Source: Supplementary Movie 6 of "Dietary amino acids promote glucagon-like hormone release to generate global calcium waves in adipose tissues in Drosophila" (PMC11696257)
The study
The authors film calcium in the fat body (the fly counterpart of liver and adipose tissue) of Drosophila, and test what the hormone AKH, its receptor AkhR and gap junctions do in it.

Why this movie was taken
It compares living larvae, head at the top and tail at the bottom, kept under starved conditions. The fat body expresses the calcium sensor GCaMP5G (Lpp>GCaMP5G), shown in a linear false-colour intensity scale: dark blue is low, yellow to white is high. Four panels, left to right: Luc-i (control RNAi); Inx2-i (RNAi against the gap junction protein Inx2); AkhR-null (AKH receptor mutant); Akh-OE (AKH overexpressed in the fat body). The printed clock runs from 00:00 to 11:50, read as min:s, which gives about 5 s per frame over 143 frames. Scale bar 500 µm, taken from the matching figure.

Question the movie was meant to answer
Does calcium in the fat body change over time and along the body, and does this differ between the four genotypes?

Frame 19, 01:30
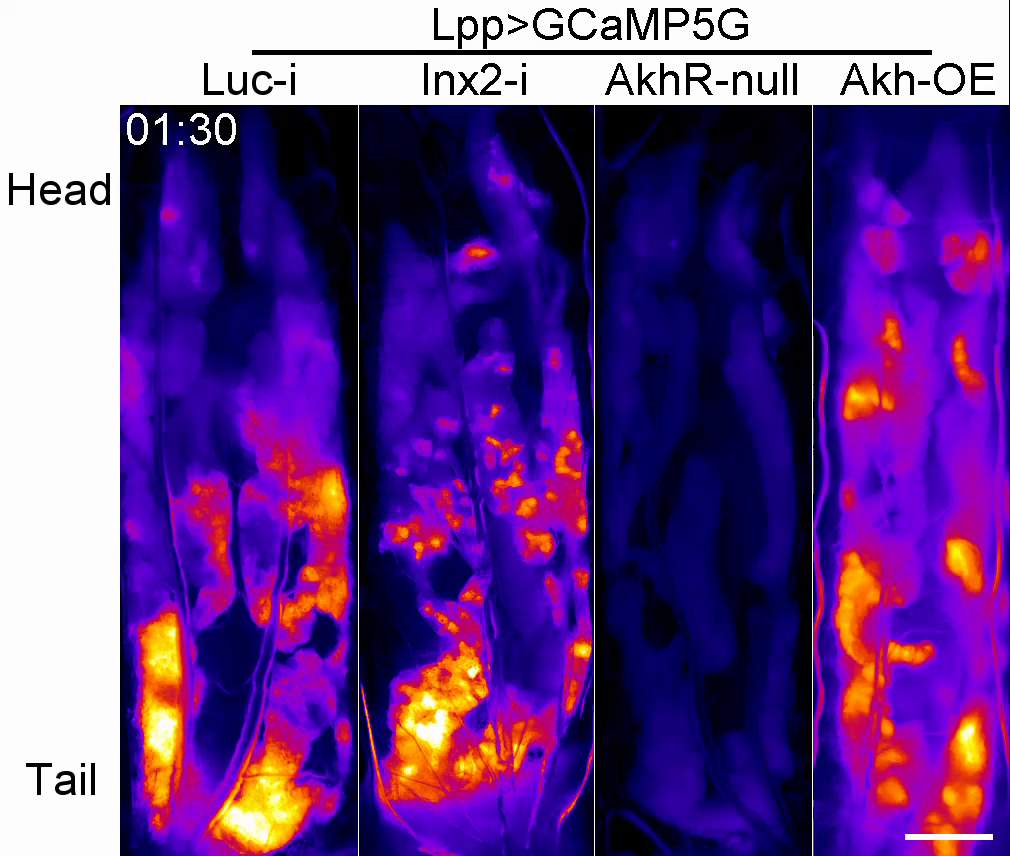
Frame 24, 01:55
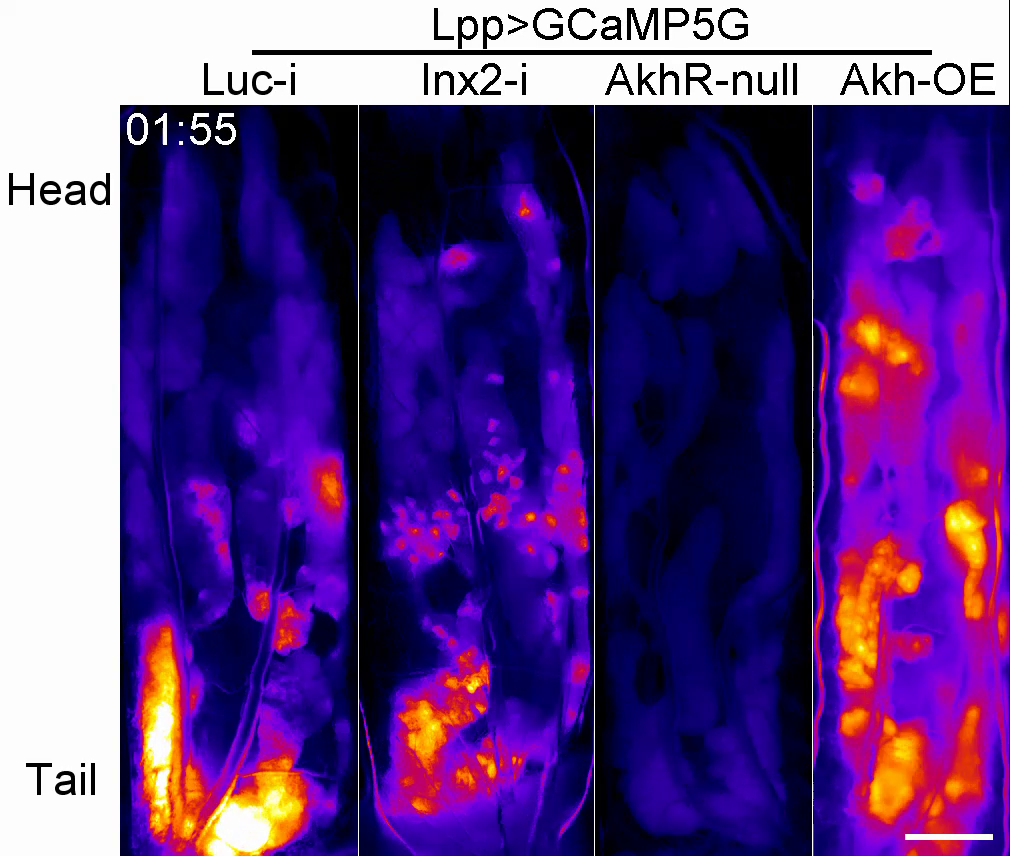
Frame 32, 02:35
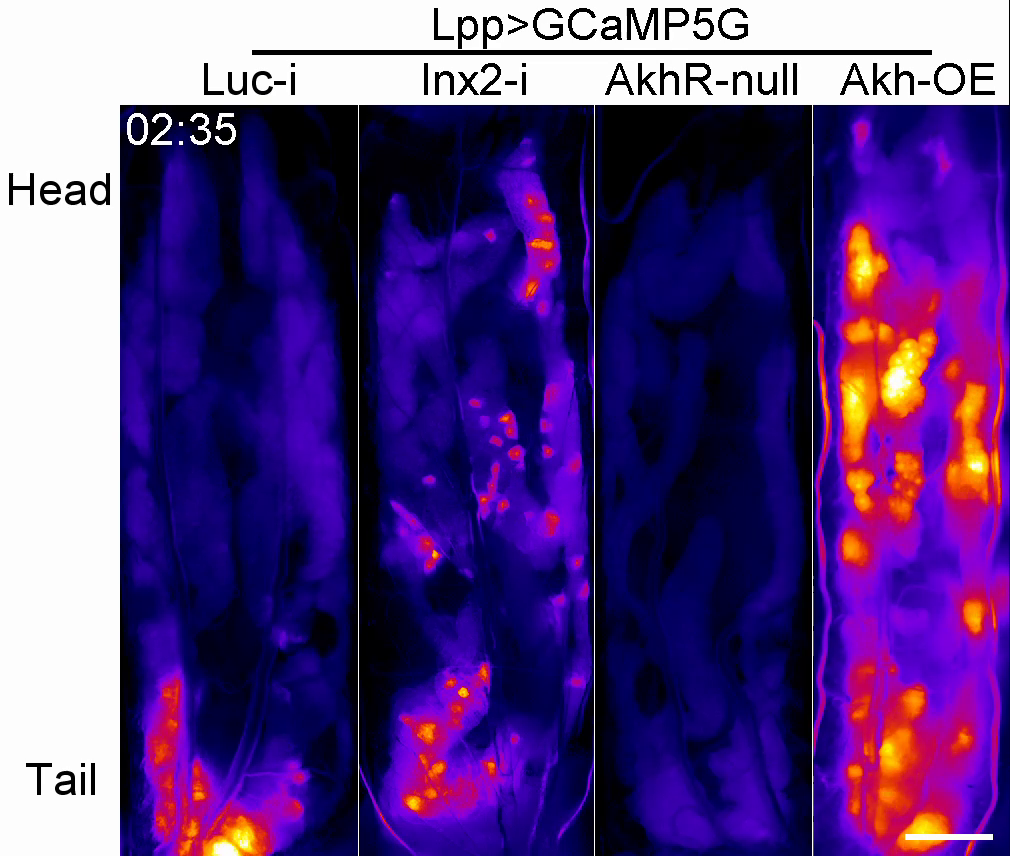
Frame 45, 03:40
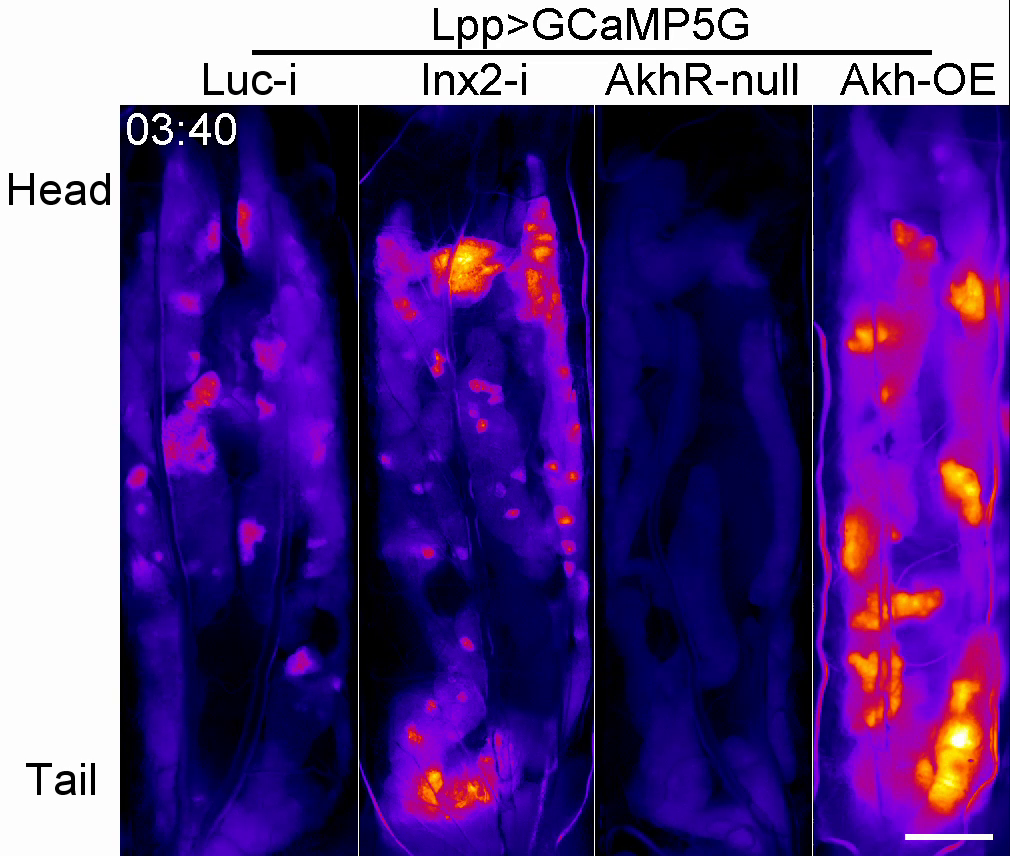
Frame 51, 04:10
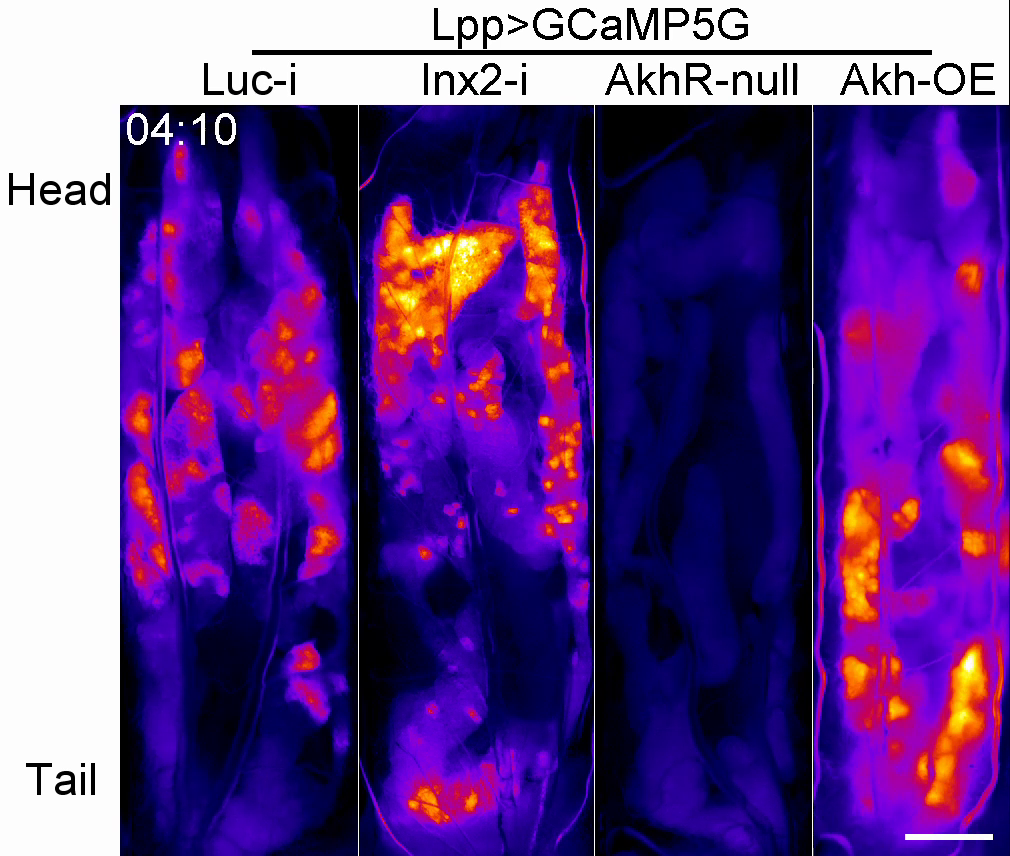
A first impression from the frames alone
Akh-OE clusters may be organised by a hidden, body-long headward rhythm of about 3 min. Seen: the most active zone changes position repeatedly. It is mostly posterior or flank at 01:30-01:55 and anterior at 02:35-03:00. It is posterior at 03:40-04:20, mid-body at 04:40 and anterior at about 05:20-06:05. It is posterior again at 06:45-07:05, mid-body at 07:25 and anterior at 08:25-08:45, with a less clear anterior/mid-body phase at 10:45-11:05. The notes treat these as independent local clusters. Inference: they may be carried by a slow envelope that runs tail to head, the reverse of the control. That would mean AKH overexpression inverts the body-wide order instead of abolishing it. Tail clusters also persist in some anterior phases (05:20, 08:25), so the envelope is not clean.

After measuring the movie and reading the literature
Fat calcium waves reuse routes in one larva
In one fly larva overproducing the hormone AKH in its fat, calcium waves that the paper calls random restarted at the same places and kept their direction in all 14 passes followed on three routes; they ran headward in the front of the body but not behind it, so no single reversed body-long wave was shown.

Two tests that matter most could not be run: a second Akh-OE larva, and Akh-OE with gap junctions knocked down. What follows is one animal, with routes chosen by eye.

The fat body of this larva makes its own AKH, and the paper calls the resulting calcium waves random. The first reader suspected a hidden wave along the whole body, from tail to head. Half of that holds.

The activity moves as described. After decoding the colour and removing the larva's sliding, the centre of bright tissue goes back, forward, back and forward at the stated times; only the last phase fails. Most of the tissue is rhythmic: 82% of blocks repeat, at a median of about 150 s.

Narrow-strip kymographs suggest why. On three routes that I followed, 14 of 14 passes kept their direction. On the right flank a source a little behind mid-body fires five times, each time sending one wave headward and one tailward. A medial band carries four of four headward. On the left, a front source sends waves tailward that meet headward ones. Directions are mostly headward just ahead of mid-body (127 blocks against 15), tailward just behind the source, and mixed in the tail.

A body-long inverted wave is not established. Intervals differ: 131 and 132 s at two mid-body sites, 168 and 185 s at two left-tail sites, from three or four intervals each. The centroid's rhythm does not beat shuffled tiles. In fairness to the reader, the best body-long wave is headward and weakly above chance (p=0.027), and the left anterior half has almost no net lag, which fits neither picture simply. One further route, on the left behind mid-body, was irregular.

Luc-i, Inx2-i and Movie 1 show tailward order, as does the untreated larva of Movie 9. Fat cultured with a brain offers a parallel: six of six local waves took one track in one direction. Repeated routes may be ordinary for AKH-bathed fat.

The paper already has local pacemakers, dose-dependent oscillation and a kymograph of this larva with visible slanted streaks. I found no report of fixed sources or repeated routes, but later Supplementary Figures were not read. Waves that restart from one sub-region are known in wing discs, the nearest other paper opened.

Speed is a puzzle: 7-16 µm/s, above the paper's local value and below its global one. Cause and mechanism, including gap-junction coupling here, are inferred and untested. Registered strip kymographs from several Akh-OE larvae would decide.

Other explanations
1. One body-long tail-to-head envelope, the inverted control (about 10%). For: centroid sequence; best plane wave is headward and marginally above surrogates (p=0.027); rows 240-420. Against: 5 of 5 tailward waves from the same source, mixed tail, unequal local periods, no centroid periodicity beyond surrogates, near-zero lag in the left anterior half.
2. Hemolymph carrying AKH headward (about 5%). For: speed above the usual local wave. Against: bead flow about 250 µm/s tailward and thousands of µm/s headward; the source emits both ways.
3. Residual periodic AKH release from the head (about 3%). Against: that drives head-to-tail waves with 300-400 s periods.
4. Re-entrant circuits instead of focal pacemakers (about 5%; may coexist). For: curved repeating routes. Not resolved in this projection.
5. Movement or display artefact (under 2%). Against: routes sharpen after registration; 0.06% of pixels near saturation; the same movie's Luc-i and Inx2-i show tailward order.
6. Truly random waves, as the paper says (under 5% for the three followed routes; open elsewhere). For: irregular left posterior route, mixed tail. Against: 14 of 14 repeats.

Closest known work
Nearest opened: PMC11696257 (source, passages and figures). Same: this movie, local waves from multiple pacemakers, periodic AKH oscillation. Differs: Akh-OE called random; fixed sources, repeated routes, unequal local periods and Akh-OE speed not found in what I read.
PMC5317010 (opened, passages): in Drosophila wing discs, oscillatory waves restart in the sub-region where the previous wave began; periodic calcium in larval fat body in vivo is also noted. Differs: epithelium and fly extract, no AKH, no body-axis direction.
PMC6180170 (not opened, abstract opening only): hormone-driven calcium waves with spatial patterns in mouse liver lobules.
PMC8601605 (not opened, abstract opening only): two cell populations coupled by gap junctions in wing discs.
PMC11213180 (not opened): preprint of the source.
Left as new: repeated routes and directions in vivo under AKH overexpression, in one larva.

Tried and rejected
A check's phase-correlation registration failed on a software error. A check's unconstrained registration failed from about frame 95; replaced by a strain-penalised elastic fit. Plane-wave fits: whole body 0.38, headward, p=0.027; anterior 0.68 and left anterior 0.74 but at the long-period search limit with little lag; right anterior 0.63, headward; posterior 0.32; the subsets had no surrogate test. Centroid rhythm not beyond surrogates. Surrogates break continuity at tile borders, so the band-coherence result shows only order larger than a tile. Peak counts split or missed events in wide regions (cord, left flank, R 250-270, R 190-210), so those intervals were not used. Left posterior route irregular. Movie 5 periods lie near the 70-frame search limit; only presence of periodicity used. Chloroform larva (Movie 9): posterior signal too weak for lags.

